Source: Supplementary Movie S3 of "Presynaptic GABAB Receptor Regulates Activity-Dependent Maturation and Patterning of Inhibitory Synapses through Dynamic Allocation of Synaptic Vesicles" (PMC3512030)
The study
The authors image axons of parvalbumin (PV) basket interneurons, which release GABA, in cultured slices of mouse occipital cortex. They study how inhibitory presynaptic boutons form and mature, using drugs and genetic changes that affect GABA signalling or actin.

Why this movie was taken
It is part of the tests of actin's role in boutons. Slices from PV-ires-Cre mice were transfected by gene gun at equivalent postnatal day 15 with Cre-dependent synaptophysin-GFP (syn-GFP, marks synaptic vesicle pools) and cofilin(S3A)-mCherry, a non-phosphorylatable, constitutively active cofilin that depolymerizes actin filaments. The labelled neuron was imaged live by two-photon microscopy at day 19. Only the syn-GFP signal is shown, in white on black, in a single panel. Each frame is a maximum projection of a Z-stack; frames are 1 min apart, with a printed clock from 0 to 59 min. There is no scale bar; the methods give about 70 nm per pixel for acquisition, but whether this holds for the movie file is unsure. A separate movie shows control neurons.

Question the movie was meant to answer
How do syn-GFP puncta along the axons behave over about an hour when this cofilin mutant is expressed?

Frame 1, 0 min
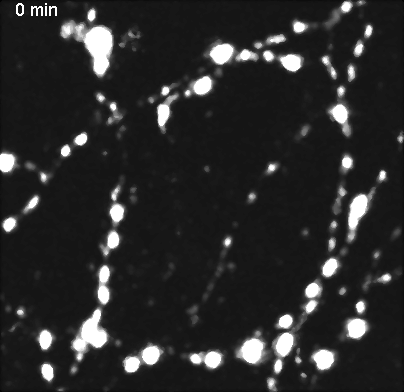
These are axon branches of a parvalbumin basket cell, an inhibitory interneuron that carries chains of en passant boutons. In each bouton, vesicles loaded with GABA cluster near release sites, and syn-GFP, a vesicle membrane protein, reports where those vesicles pool. From other work in hippocampal axons, the pools are not sealed: boutons share mobile vesicles with their neighbours [PMC2908741]. How these travel is less settled: transport packets use microtubules, but recycling vesicles may move mainly on growing actin filaments [PMC7578807], while actin is also thought to help hold pools in place. Cofilin normally severs and disassembles actin until phosphorylation at serine 3 silences it; the S3A mutant escapes that brake. After about four days of expression, weaker actin could therefore loosen vesicle pools or slow their traffic, and the movie asks whether puncta move, merge, split or vanish within an hour.

At the start, vesicle pools are still clustered, so this axon has not lost its ability to concentrate them. Sizes vary widely, from large, saturated pools, some elongated or fused-looking, to small puncta strung along the same branches. Faint syn-GFP bridges several neighbours, probably vesicles or reporter in the axon shaft, and one thin branch carries only sparse, dim puncta. Some large masses may be overlapping boutons in the projection. A single frame cannot separate stable boutons from transport packets, nor attribute the size range to cofilin without the control neurons.

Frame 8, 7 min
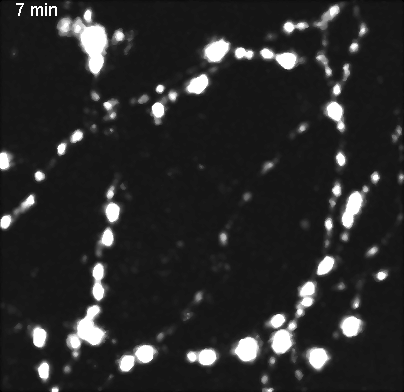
Over these seven minutes the axon behaves as two populations. Large boutons keep their vesicle pools and their order along each branch, apart from a slight shared drift of the field, so weakened actin has not made them disperse. Their saturated signal could still hide vesicle exchange. Between them, small syn-GFP puncta turn over from minute to minute. In the gap between two neighbouring boutons in the lower, crowded stretch, a faint streak at 0 min gives way to a smear at 5 to 6 min and then to separate puncta at 7 min. These are probably vesicle packets passing along the shaft, on microtubules or on actin, pausing and moving on; at one frame per minute I cannot follow individual packets or assign direction.

Some larger pools also reshape: the elongated one on the right-hand branch develops a waist and now looks two-lobed, and the teardrop pool below the upper arch has lost most of its tail. This could be local vesicle redistribution, or adjacent pools resolving; a slow change of focus could also dim a thin tail. Without controls, none of it can yet be credited to cofilin.

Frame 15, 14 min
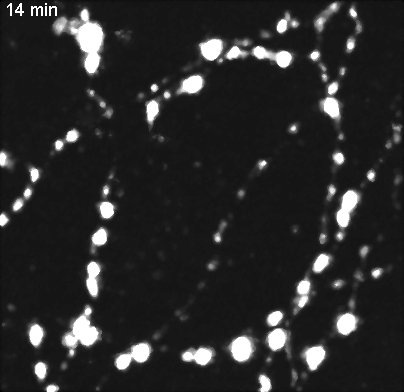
The large boutons keep holding their vesicle pools while syn-GFP is exchanged around them. The largest gain is on the branch that leaves the lower edge: small puncta there give way at 8 to 9 min to a bright pool with about twice the earlier signal, still present at 14 min. Vesicles have probably arrived and been captured, so clustering still works with weakened actin.

The pool below the upper arch is compact at 9 min and has a tail at 10 min, which fills with a bright tip by 12 min, becomes a curved streak at 13 min and mostly shortens by 14 min. The tail's first appearance coincides with a small jump of the recording that probably changed focus, as does the fading of a patch beside the upper-left cluster, so neither is safe evidence. The filling and emptying after 10 min is better evidence that vesicles spill into the adjoining shaft, then return or move on.

Traffic between boutons stays fast. Puncta in the crowded lower stretch smear together and then thin out, the elongated packet on the left branch resolves into two, and a syn-GFP bridge joins two boutons on the arch at 14 min.

My size-based split was too simple: several dim puncta on the thin central branch persist, so some small ones are probably stable sites. The two-lobed pool stays two-lobed, favouring adjacent boutons.

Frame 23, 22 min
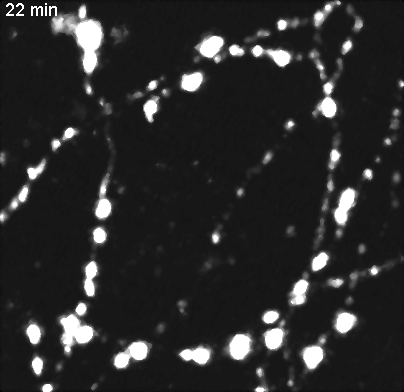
Most large boutons still retain their vesicles, but this interval gives the first clear loss of a bright pool. On the branch that leaves the lower edge, the pool that formed at 8 min starts to empty by 16 min and draws out into a streak around 17 min; by 20 to 22 min only small puncta remain in that stretch, with roughly a fifth to two fifths of the earlier signal. Drift of the field cannot explain this, because it is bringing more of that branch into view, including the rim of another bright bouton at the very edge. Vesicles probably moved along the shaft, perhaps into that bouton, though I cannot trace them. Captured pools here can thus last minutes and then disperse.

At the left margin, a bright pool leaves the view as the field drifts and so says nothing about loss; puncta strung between it and the neighbouring bouton are visible at 15 to 19 min. That neighbour puts out an arm along its branch at 20 to 22 min.

The packed lower-left cluster loosens into separate lobes at 21 to 22 min, probably boutons shifting or vesicles leaving the stretches between them. Along the shafts, syn-GFP now picks out the thin axon above the left-hand chain, lengthens the trail on the right branch and lines the side branch off the lower right chain, consistent with packets in transit. Whether weakened actin promotes this release still needs the controls.

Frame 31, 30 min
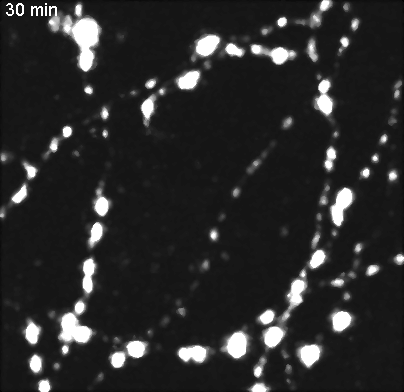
Large boutons go on holding their vesicle pools while syn-GFP moves through the shafts between them in bursts. In the lower chain, a streak links two large boutons at 27 to 29 min, weakening each minute, and is gone by 30 min, whereas just above, a trail leading down from the doublet is still present. Vesicles probably leave or pass through a bouton as packets, with little visible cost to its saturated pool.

On the thin central branch, one punctum stretches into a streak at 23 to 25 min, rounds up by 26 min, and is drawn out again at 30 min, while the bright punctum below it stays put. Mobile vesicles may repeatedly gather and spread near stable sites. Elsewhere, the thin axon above the left-hand chain breaks into separate puncta, and a dim punctum near the right margin brightens, through accumulation or better focus. The recording jumps slightly between 29 and 30 min, probably with a change of focus, so changes in that step alone are less certain.

The bright pool growing at the lower edge from about 25 min is the next bouton along that branch, carried into view by drift. It is not the pool lost earlier, whose stretch still holds only a small punctum that brightens and fades.

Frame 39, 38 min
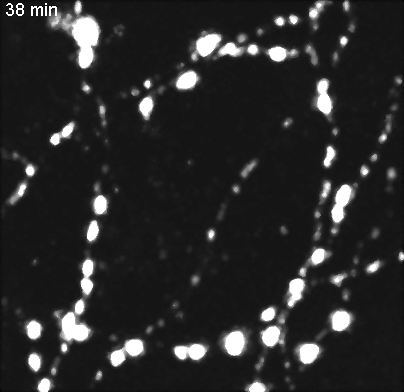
Vesicles keep cycling between clustered and spread states in the thin shafts, while the large boutons hold their pools. On the central branch, the streak of syn-GFP gathers into a bright punctum with a fainter tail by 33 to 35 min, stays compact at 37 min, then spreads again by 38 min. It remains in the same stretch of axon, so this repeat supports local gathering and release at a weak trapping site over one-way transport.

Where the arch meets the right branch, an elongated pool extends from 34 min and reaches the upper bouton of the doublet at 37 min. By 38 min the link has broken, with no obvious gain in the saturated bouton, so delivery is unproven. Lower on that branch, a near-continuous trail at 35 to 37 min breaks into puncta, probably as vesicles pause or cluster. A faint bridge also joins two large lower-right boutons at 38 min. Weakened actin could loosen vesicle capture, but the controls must show whether this exceeds normal exchange.

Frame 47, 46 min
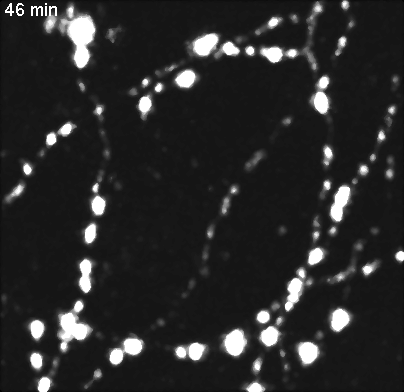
Vesicle material spreads through more of the thin central branch, and this weakens my claim of fixed sites there. The bright punctum I described as staying put is still compact at 39 min, loses more than half its signal within the next minute, and is a faint, elongated patch at 46 min. The punctum above it roughly doubles at 39 min and stays bright to 41 min, then falls to a remnant at 42 min as a string of small packets appears. Vesicles may be passing from one site to the next, but I cannot trace them. By 45 min syn-GFP traces this shaft almost continuously toward the right branch. Vesicles probably redistribute among several weak trapping sites, though direction is unresolved.

The side branch off the lower right chain does the same: its main punctum holds until about 43 min, then breaks into a row of packets at 45 min and a curved streak at 46 min. The large boutons still keep their pools; the smaller of the lower pair looks slightly reduced at 46 min, little more than its usual fluctuation. Retention thus seems to scale with pool size, but saturation hides modest losses, and cofilin's contribution remains untested here.

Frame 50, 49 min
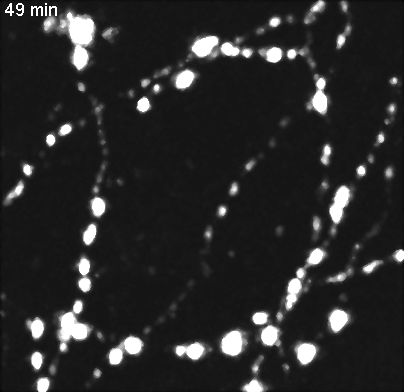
Vesicles on the thin central branch gather again, reversing the spread seen at 46 min, but not at the site that lost them. The elongated patch on the upper part of the branch narrows into a brighter streak at 47 min and is a shorter punctum by 48 min. The streak two sites below it rounds up within one minute and stays compact, leaving a row of separate puncta at 49 min. This new punctum lies above the once-bright site that dimmed at 40 min, which still carries only about half its earlier signal. Clustering therefore still works in this axon, but vesicles can settle at a new position, so these are shifting weak traps more than fixed sites. One frame per minute cannot exclude newly arriving packets.

Other shafts do the opposite at the same time: above the left-hand chain, a distinct punctum gives way to a fine, beaded syn-GFP trace. A uniform loss of focus is therefore not the cause, though branches at different depths could respond differently to a slow focus drift. Faint packets also line the central branch's lower end toward the paired boutons. Large boutons keep their pools. This shows weakened actin is compatible with reclustering, but not whether it changes its rate.

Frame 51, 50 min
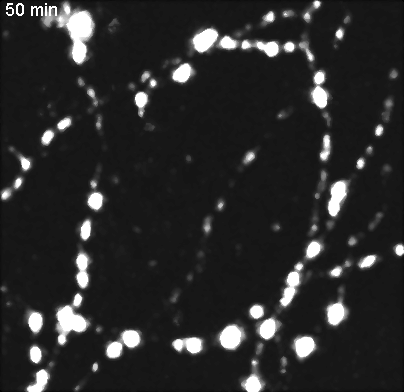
Small vesicle clusters differ from the minute before while the large boutons keep their pools, but part of this is not biology. The field jumps by about 6 pixels, roughly 0.4 µm at the stated scale, against about a third of a pixel in most minutes, and puncta all over the field change about twice as much as usual. The recording was probably refocused, as at 10 and 30 min, so these changes may not have happened within one minute.

The central branch gives the best case for real exchange. The second punctum in the row at 49 min falls to background, the next one below loses about half its signal, and the one above about doubles. No such loss occurred there at the earlier jumps, so vesicles have probably left that site, perhaps for the neighbour above, though the transfer was not seen. The reclustering I described was therefore brief for part of the row.

Other changes are weaker evidence. The short tail on the bouton below the arch appears at this jump as it did at the others, and the compact punctum low on the right branch, now a thin trail, also dimmed each time; both probably lie near the edge of the imaged depth. A side-branch streak that condenses into a punctum, and a far-left streak that resolves into two, could be real. Cofilin's effect on this rate still needs the controls.

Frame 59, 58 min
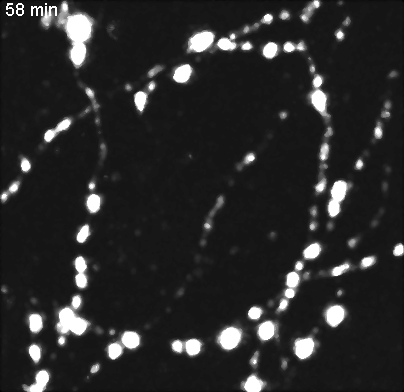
A large bouton on the right branch appears to shed part of its vesicle pool, the clearest such sequence so far. Its lower edge puts out a tail at 51 min that stretches along the shaft by 53 min; by 54 min the tail is gone and a separate punctum sits below. This punctum is probably a packet that detached, though a passing one could look the same. A new tail shows by 57 min, so release may recur. Focus stays steady through these minutes, so the tails are probably real.

Farther down that branch, the thin trail seen at 50 min gathers into a punctum by 53 min and a brighter one by 57 min, while the pool above it splits and rejoins. Vesicles probably collect there, but I cannot trace them to the bouton.

On the central branch the upper bright punctum persists while its lower neighbours merge and separate. The site between them that emptied at 50 min does not refill, although it had held a punctum in nearly every earlier frame, so this loss was more than a flicker and trapping strength differs between sites. Nearly all large boutons have kept their pools for the hour; only the control neurons can show whether active cofilin raises this exchange.

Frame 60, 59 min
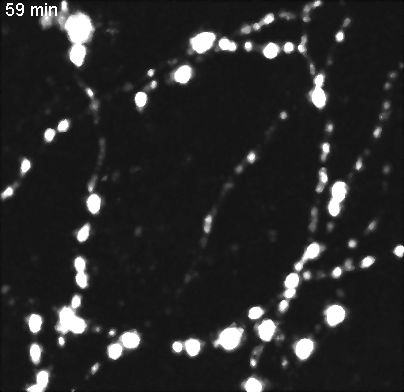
The large bouton on the right branch loses its tail within this minute and its vesicle pool rounds up, leaving a gap in the shaft below. The punctum beyond that gap was already there at 58 min and is now only more distinct, so the tail's vesicles may have been drawn back or have moved into it. That leaves my suggestion of recurring release unproven, and weakens the case that the earlier tail shed a packet.

Farther down, the brightest syn-GFP in the lower cluster now lies nearer the bouton, while the pair of puncta below merges into a streak. The side-branch packet splits in two as two far-left puncta join, so clustering and dispersal still occur together. On the central branch, the streak shortens to its lower half.

The hour ends with nearly all large pools retained and small ones still exchanging. With actin probably weakened, large-scale clustering persists; whether cofilin speeds the exchange needs the control movie.

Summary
In this parvalbumin basket cell axon, GABA vesicles marked by syn-GFP sit in large pools at en passant boutons, joined by thin shafts through which smaller packets probably travel. From other work, boutons share vesicles [PMC2908741] that move on microtubules or on growing actin [PMC7578807], and actin may also help hold pools; active cofilin should weaken that actin. From 0 to 59 min the large boutons kept their pools and their order along each branch; of 22 measured, 21 changed their saturated area by no more than about 16%, and one shrank by about a fifth. Small puncta stretched, merged, split and re-formed between frames. Near the lower edge a pool gathered at 8 to 9 min and dispersed at 16 to 20 min. On the central branch, a bright punctum held for 39 min, lost more than half its signal by 40 min and never fully refilled while a neighbour doubled; syn-GFP lay almost continuous at 45 min, reclustered at a new position by 47 min, and another site emptied at 50 min and stayed empty. On the right branch, a bouton extended a tail at 51 to 53 min, a separate punctum lay below at 54, and another tail was gone by 59.

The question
Partly answered. With active cofilin expressed, large syn-GFP pools stay in place for the hour while small puncta and shaft signal are remodelled over minutes. Measured the same way, unsaturated puncta found again at the same spot after 5 min are about 55% here, 68% in the control movie and 79% with cofilin(S3D), which mimics the phosphorylated, inactive form. The gap from S3D is robust and fits actin stabilizing small vesicle clusters. The gap from control vanishes when the control, shown at lower contrast, is brightened twofold, so these two movies cannot show that active cofilin speeds exchange; unsaturated recordings from several cells are needed. Saturation hides changes within large pools and one-minute sampling loses packet identity. The recording jumps at 10, 30 and 50 min, probably by refocusing, so changes confined to those steps, such as the tail appearing below the arch, are weak evidence. Actin itself is not seen.

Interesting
Neighbouring sites change oppositely without a jump in focus: on the central branch at 39 to 41 min one punctum dims as the next brightens, and at 58 to 59 min a right-branch pair merges while a side-branch packet splits. Vesicle trapping may be controlled locally, perhaps through calcium or actin. I am moderately sure of the pattern, unsure of the cause. Test with faster imaging of syn-GFP and axonal calcium, with and without tetrodotoxin.

Syn-GFP repeatedly gathers and spreads along the central branch, sometimes at one site, sometimes at a new one. In hippocampal slices about 20% of GABAergic boutons come and go at particular axonal positions over hours and look like immature synapses [PMC3693093]; these puncta may be similar, but minutes is much faster, so many may be only packets. I am moderately sure of the recurrence, but not that the same vesicles return. Test by photoactivating tagged vesicles, then staining for active-zone proteins and postsynaptic gephyrin.

An elongated pool on the right-hand branch has little waist at 0 min and a clear one by 15 to 22 min, which then deepens and softens, notably shallow at 41 and 52 min. This variation argues against a steady division; two adjacent boutons exchanging vesicles, or tilting relative to the focus, fit better, with low confidence. Test with a cytosolic axon fill, unsaturated imaging and later electron microscopy.

